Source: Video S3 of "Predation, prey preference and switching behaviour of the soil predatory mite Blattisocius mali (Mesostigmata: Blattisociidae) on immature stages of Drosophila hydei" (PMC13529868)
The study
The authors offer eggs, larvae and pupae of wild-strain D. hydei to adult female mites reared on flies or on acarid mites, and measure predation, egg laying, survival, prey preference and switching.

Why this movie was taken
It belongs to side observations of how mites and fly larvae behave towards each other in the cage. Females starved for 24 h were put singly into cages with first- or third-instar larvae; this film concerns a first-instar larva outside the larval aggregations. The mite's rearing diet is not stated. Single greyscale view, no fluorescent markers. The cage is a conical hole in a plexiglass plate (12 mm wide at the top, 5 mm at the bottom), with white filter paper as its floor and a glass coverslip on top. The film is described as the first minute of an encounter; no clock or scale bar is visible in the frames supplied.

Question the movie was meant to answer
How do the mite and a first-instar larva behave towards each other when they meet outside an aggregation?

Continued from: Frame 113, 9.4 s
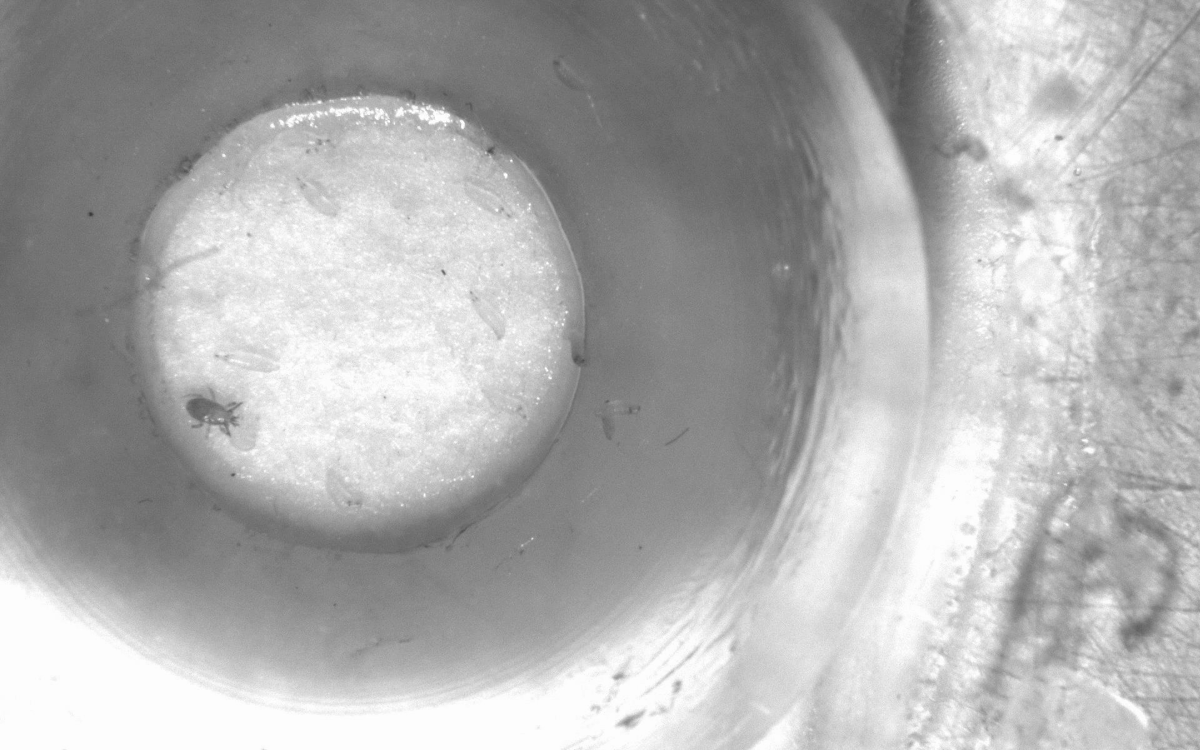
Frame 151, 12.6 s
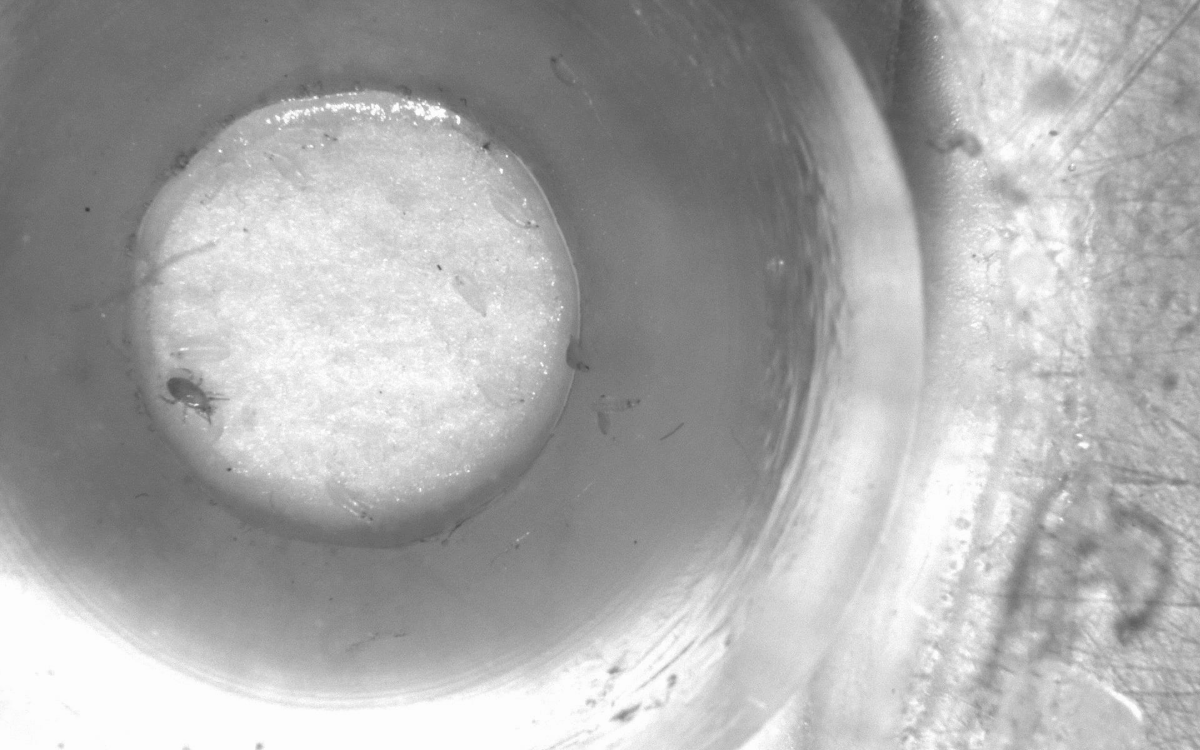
The mite still has its prey and now hauls it backwards, which strengthens the case for a firm grip. Mostly between about 10.5 and 12.1 s, it backs toward the floor's edge by somewhat under half its body length relative to the paper, turning slightly, and the pale larva at its front end comes with it. Walking backward while the chelicerae stay fastened would keep tension on the prey and deny it purchase on the paper, though the larva's thrashing may also push or swing the mite.

The captive is not paralysed: its rounded form becomes narrow, rounds up again near 11.5 s, then stretches out by 12.1 s. This repeated bending and extension suggests active muscle contraction, with some shape change probably imposed by the pulling. Its outline fades at times, as before, without release. Piercing and feeding remain unseen.

The mid-floor larva crawls most of a body length and passes close beside the mite, which does not visibly turn toward it; the mite is probably occupied with its captive.

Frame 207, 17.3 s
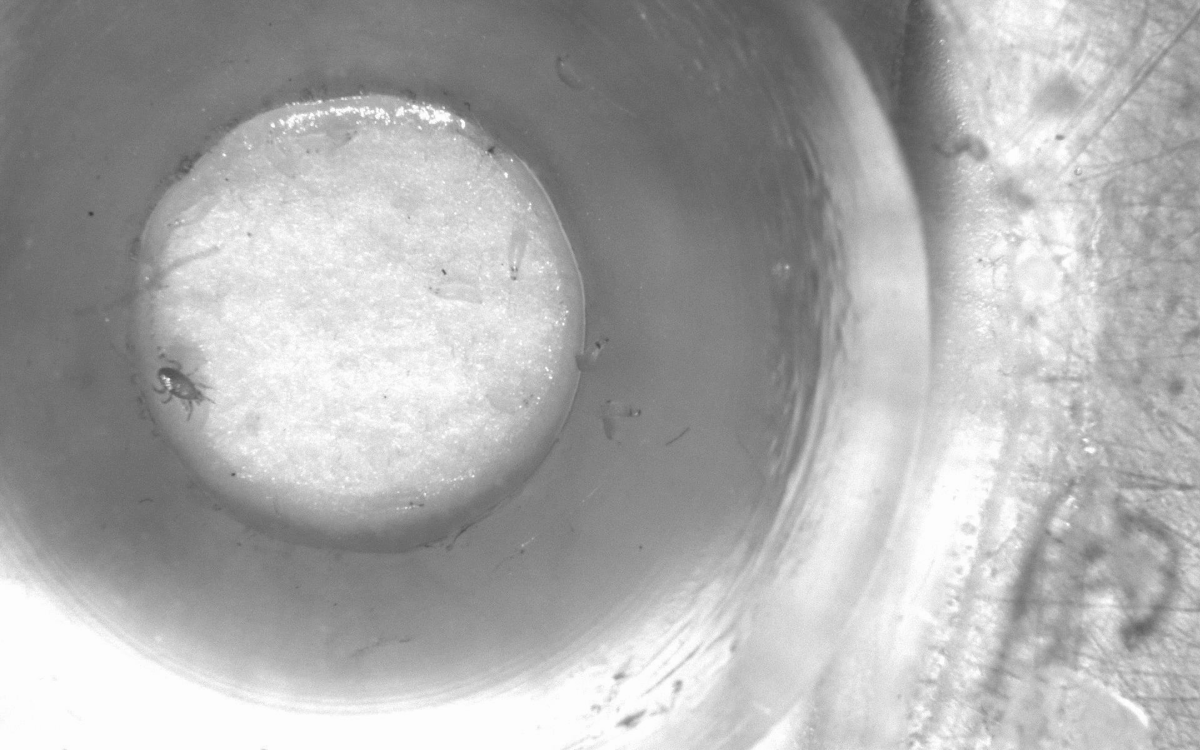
The mite holds its larva near the floor's edge after backing a little farther toward it, and a second larva crawls right up to it. The mite shifts by somewhat under half its body length relative to the paper, mostly before about 15 s, then stays put with legs spread. The captive moves with it: rounded against the mouthparts at about 13.6 to 13.9 s, then slender and tapering beyond the forelegs, with fewer large bends. It may be tiring, pinned or resting.

The free mid-floor larva reaches the rim behind the mite, and from about 15.5 s its head end lies at the mite's hind end and legs, its body along the mite's flank. The mite neither turns nor lets go, so a larva within reach of its hind legs does not provoke an attack while its mouthparts are occupied.

Elsewhere, a free larva near the floor's middle bends and swings its axis by several tens of degrees, consistent with one-sided body-wall contraction during steering. Another crawls inward from the opposite margin by most of a body length. Neither course suggests a shared alarm. Feeding remains unseen.

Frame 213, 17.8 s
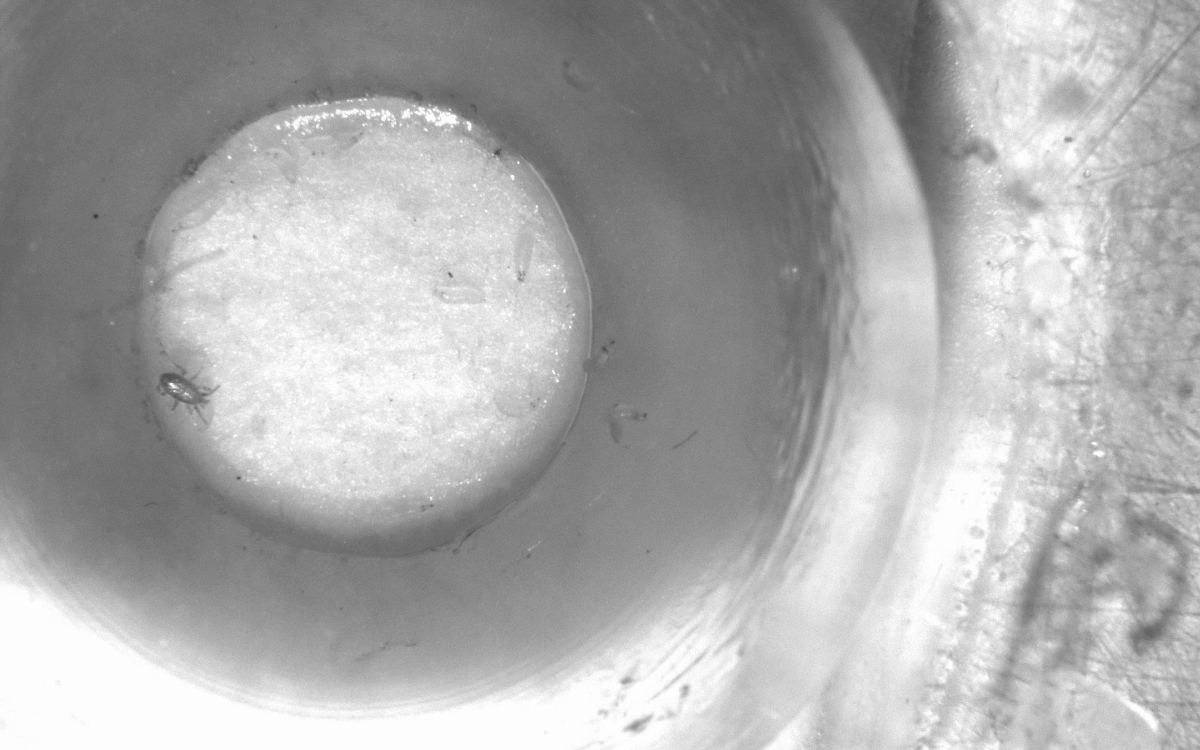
The mite stays at its place near the floor's edge with its larva still at its mouthparts, making only small leg adjustments and perhaps a slight turn. Its apparent displacement matches that of the whole cage. The captive's pale, tapering body lies beside and beyond one foreleg and hardly bends in this half second, so the quiet looks like a stalemate. Feeding remains unseen.

The second larva stays alongside the mite's flank, its head end beside a hind leg, and neither animal responds visibly. The free larva that was bending near the middle of the floor now lies nearly straight and makes little net progress over the paper. The slender larva near the opposite margin also keeps its place. Farther round the rim, another larva seems to extend slightly onto the paper, possibly the reaching phase of a stride, though its faint outline makes this uncertain. Such brief pauses and small reaches show no coordinated flight from the predator.

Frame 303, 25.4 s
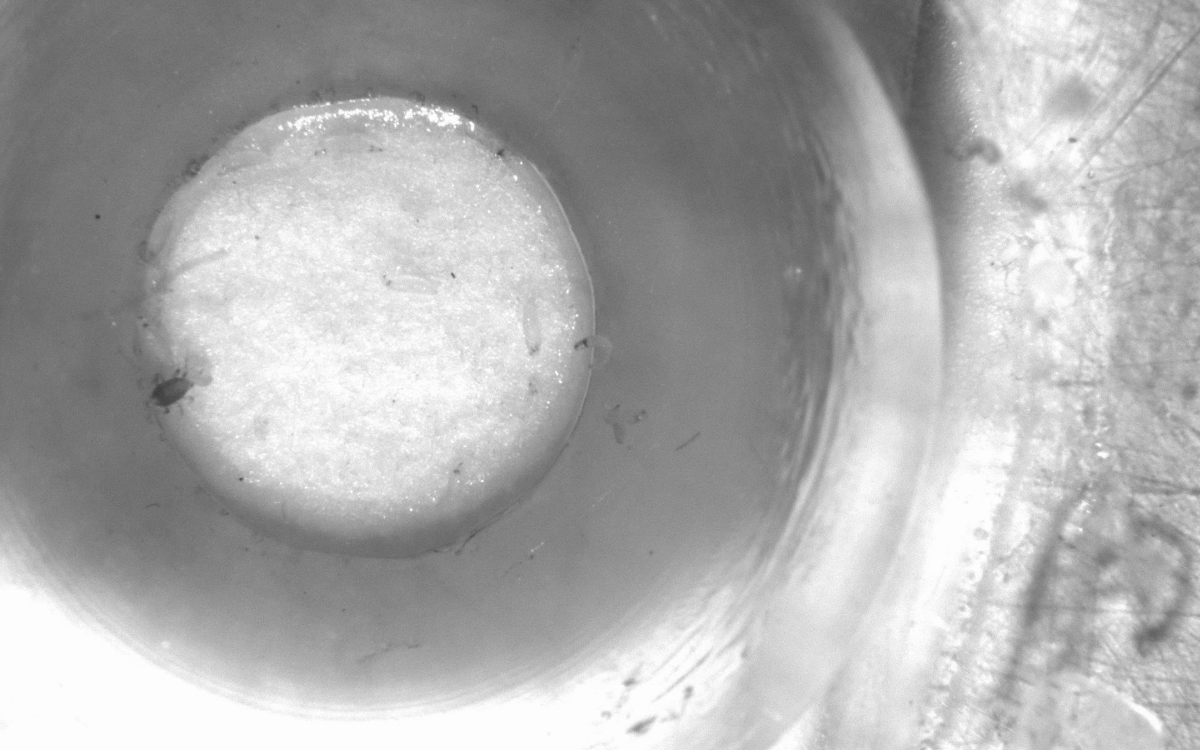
The mite keeps its larva while the struggle turns forceful again and swings the mite almost full circle. After a quiet phase to about 21 s, the captive bends across the mouthparts from one side to the other near 22 s. Between about 22.3 and 25.4 s the mite then turns through roughly 325°, always in the same sense. Its rear travels about three times as far as its mouthparts, which stay within little more than half a body length of paper where the larva lies.

That is how a body would turn about a fixed cheliceral grip. The mite may be swung by a thrashing larva of its own size, or may walk round it for leverage; the two cannot be separated. The larva is at the front end at nearly every stage, curled or stretched, so the grip very probably survives. Piercing and feeding remain unseen.

The second larva beside the mite creeps up the rim and stays there through the turn, close but not seized. Two other free larvae each crawl roughly a body length without apparent alarm.

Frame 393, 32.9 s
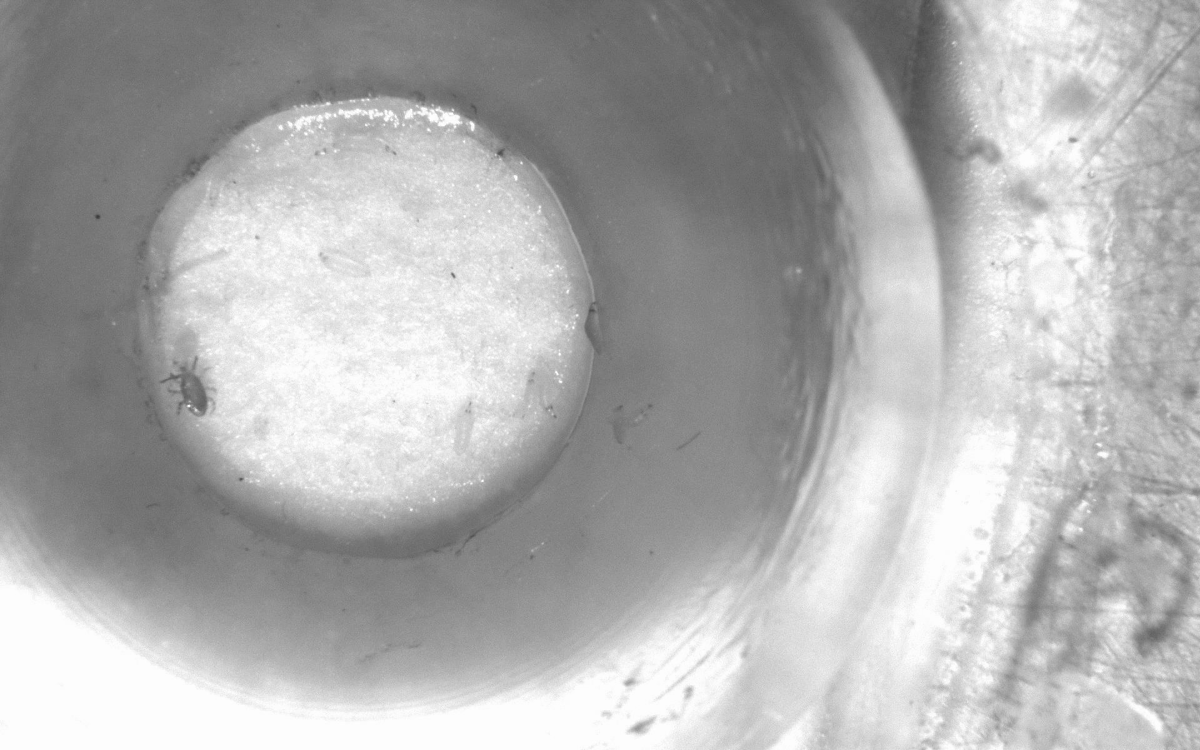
The mite keeps its larva, and the violent reorienting gives way to a steadier hold. At about 26.6 s the captive is still a distinct curl at the mite's front end. From 27.9 to 31.7 s it stays rounded and compact against the mouthparts and forelegs while the mite, legs braced wide, barely shifts. By 32.9 s the mite has swung its body through nearly 90°, and the pale larva is still at its front end. The rear swings farther than the front, as expected if the chelicerae are fastened and act as the pivot.

This strengthens the case for a sustained grip. The calmer larva could be tiring, losing fluid through a wound or simply pinned; its posture cannot separate these, and no shrinkage or feeding is visible. The last turn may be the mite changing leverage or the larva pulling.

Meanwhile one free larva bends, then crawls about a body length across mid-floor, and another comes inward from the margin. Neither shows visible alarm.

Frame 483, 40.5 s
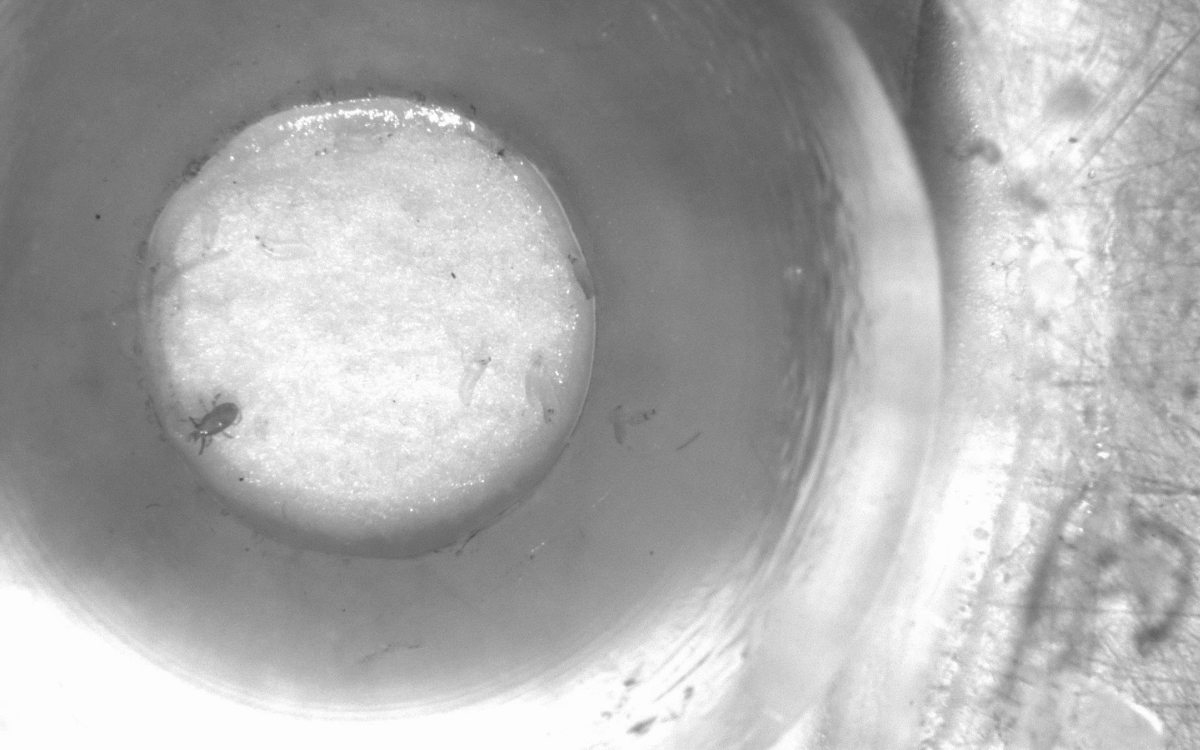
The mite carries its larva round to the floor's rim and holds it there. From 32.9 to about 36.7 s it swings its body through roughly 100°, until its mouthparts face the rim; it then stays there with its legs spread to 40.5 s. The captive goes with it: stretched from the mouthparts at about 33.9 s, lying as a pale body between mouth and rim from about 36 s, and curled clearly against the forelegs near 38 and 39.6 s. Against the darker margin its translucent body shows mainly as a pale outline.

In this turn the front end travels farther than the rear, so the mite is moving its prey rather than only pivoting around it. The renewed curls show that the larva still contracts its body wall after some 40 s of contact, which argues against rapid paralysis. Feeding is still not visible.

Free larvae crawl up to about a body length, and one bends its front end, probably steering. None shows visible alarm.

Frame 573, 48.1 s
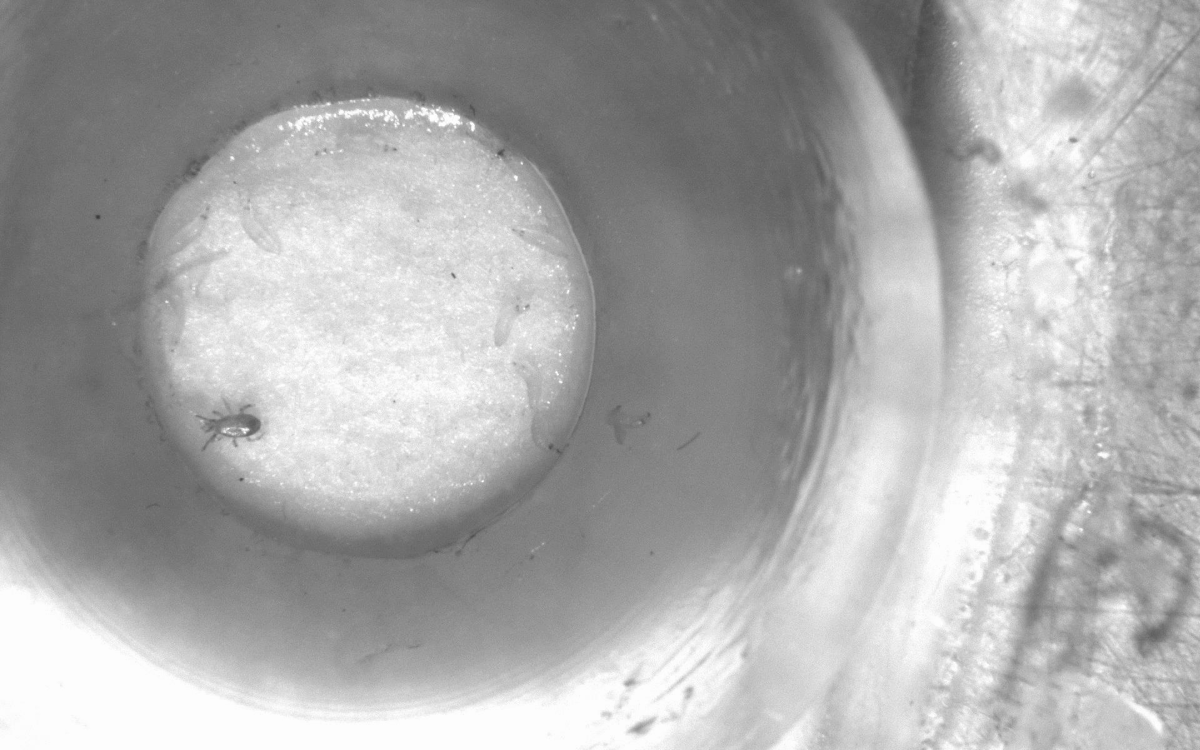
The mite backs away from the rim and takes its larva with it. Until about 42.5 s the captive bends and stretches from the mouthparts toward the margin. Mostly between about 42 and 44 s the mite backs off by roughly half a body length and turns some 20 to 30°, then stands with its legs spread. The larva's outer end comes off the margin as well, and the faint, pale body stays in front of the mouthparts and beside one foreleg to 48.1 s. As in the earlier backward move, walking away from the prey's free end would keep tension on it and deny it purchase on the rim.

After 45 s the captive makes only small movements, while the mite still adjusts its legs. The larva may be weakening or resting; piercing and fluid uptake cannot be seen.

The free larvae behave independently: one crawls head-first about a body length across the floor, then bends its head end aside; another swings through a large angle, and a third follows the rim. This fits exploratory crawling and steering rather than a shared alarm.

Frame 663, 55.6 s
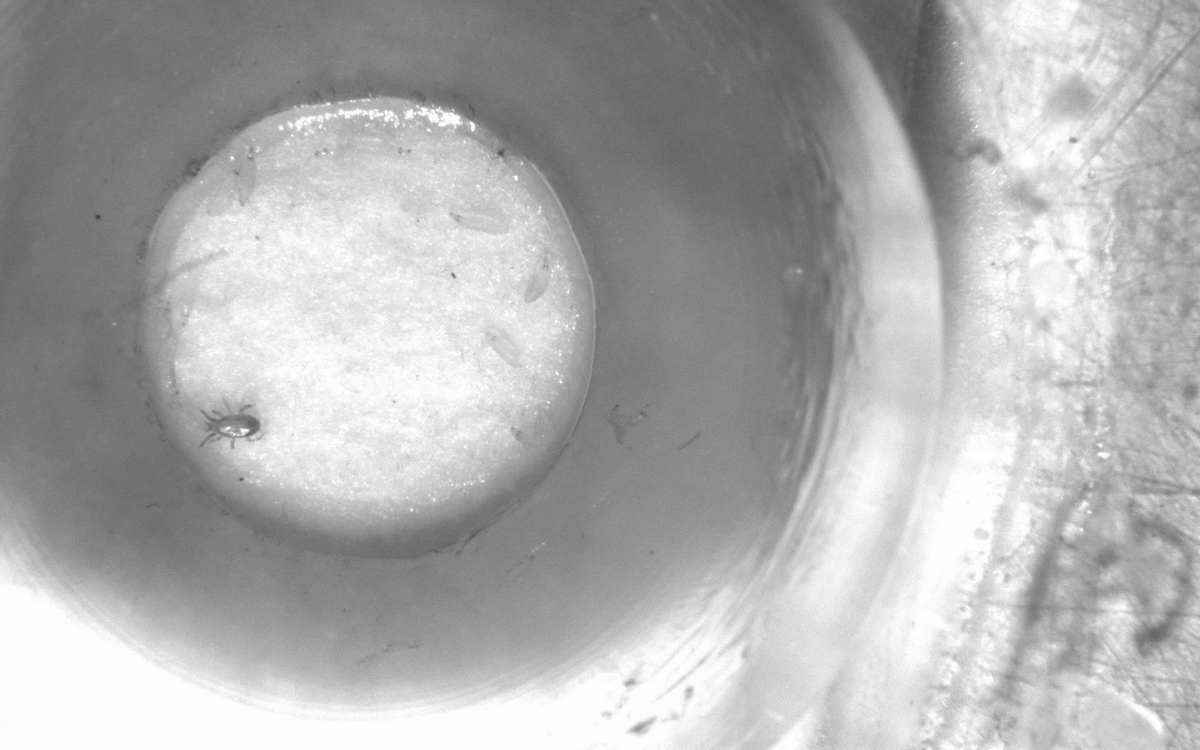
The mite stands still with its larva at its mouthparts, and the larva's resistance is fading. Through these 7.5 s the mite moves only its legs, less and less, and the captive remains a faint, pale body held out in front of the mouthparts beside one foreleg. Its movements fall to roughly half of what they were before 45 s, with no more large bends or swings. Tiredness, a wound with fluid loss, or secure pinning could each explain this. A motionless mite with its mouthparts on quiet prey is also what feeding would look like, but uptake cannot be seen.

The free larvae move steadily. One crawls inward from the margin by about a body length, led by the narrow end bearing dark specks, probably the mouth hooks and head skeleton. A second moves inward and then nearly stops, a third heads for the rim, and another at the rim bends, then seems to point its head end back onto the paper.

A larva creeping along the margin brings its head end to about half a mite body length from the forelegs and closer still to the captive. The mite does not turn, as expected of a predator already occupied with prey.

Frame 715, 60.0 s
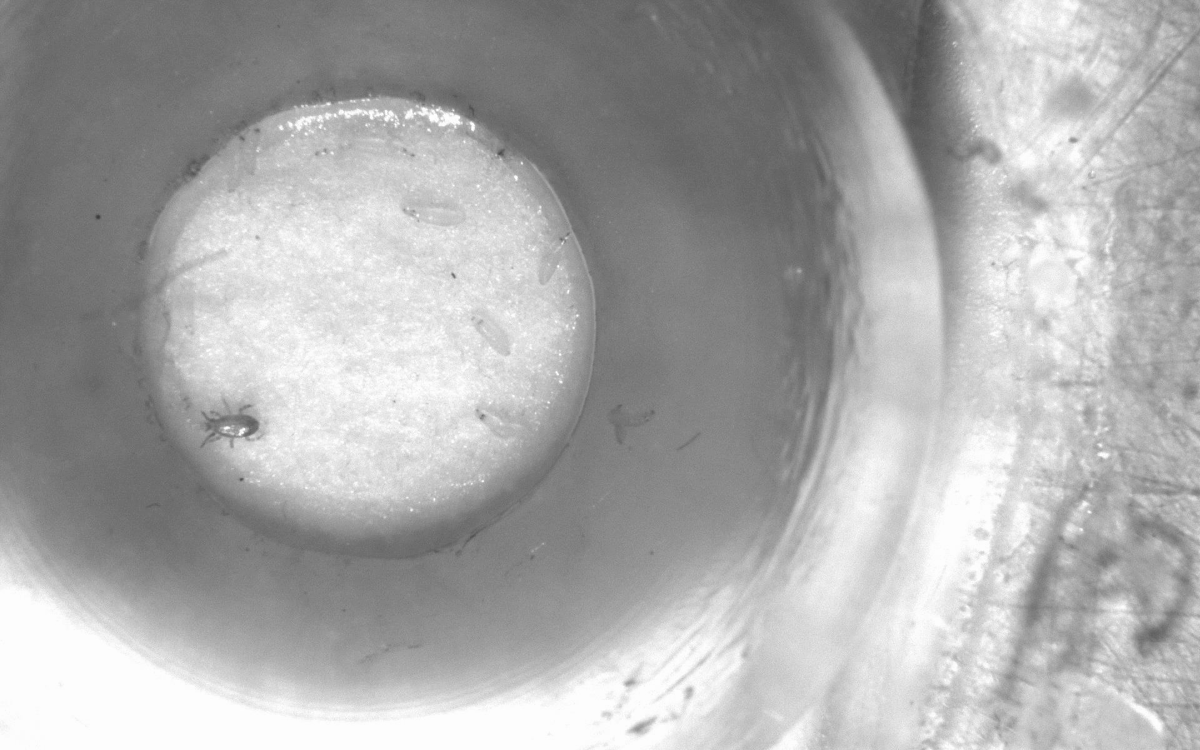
The mite still has its larva at its mouthparts at the end, and neither animal moves much. It stands with legs spread and makes only tiny leg movements, while the faint, pale captive stays in front of its mouthparts beside a foreleg. The hold has therefore probably lasted the whole minute, and the quiet favours the mite: the captive no longer bends strongly. Death and fluid uptake are not visible, so the start of feeding cannot be fixed.

The larva creeping along the margin advances further, and from about 57.5 s its speckled head end meets or overlaps the captive's outer end, a few tenths of a mite body length from the nearest foreleg. It does not recoil, and the mite neither turns nor changes prey. In so faint an image, touching cannot be told from lying very close.

The free larvae forage on. One crawls head-first nearly a body length across the paper, another reaches the rim, and a third advances only slightly. The larva at the far rim brings its head end, then its body, onto the paper, confirming its earlier turn inward. Their headings differ, with no shared alarm.

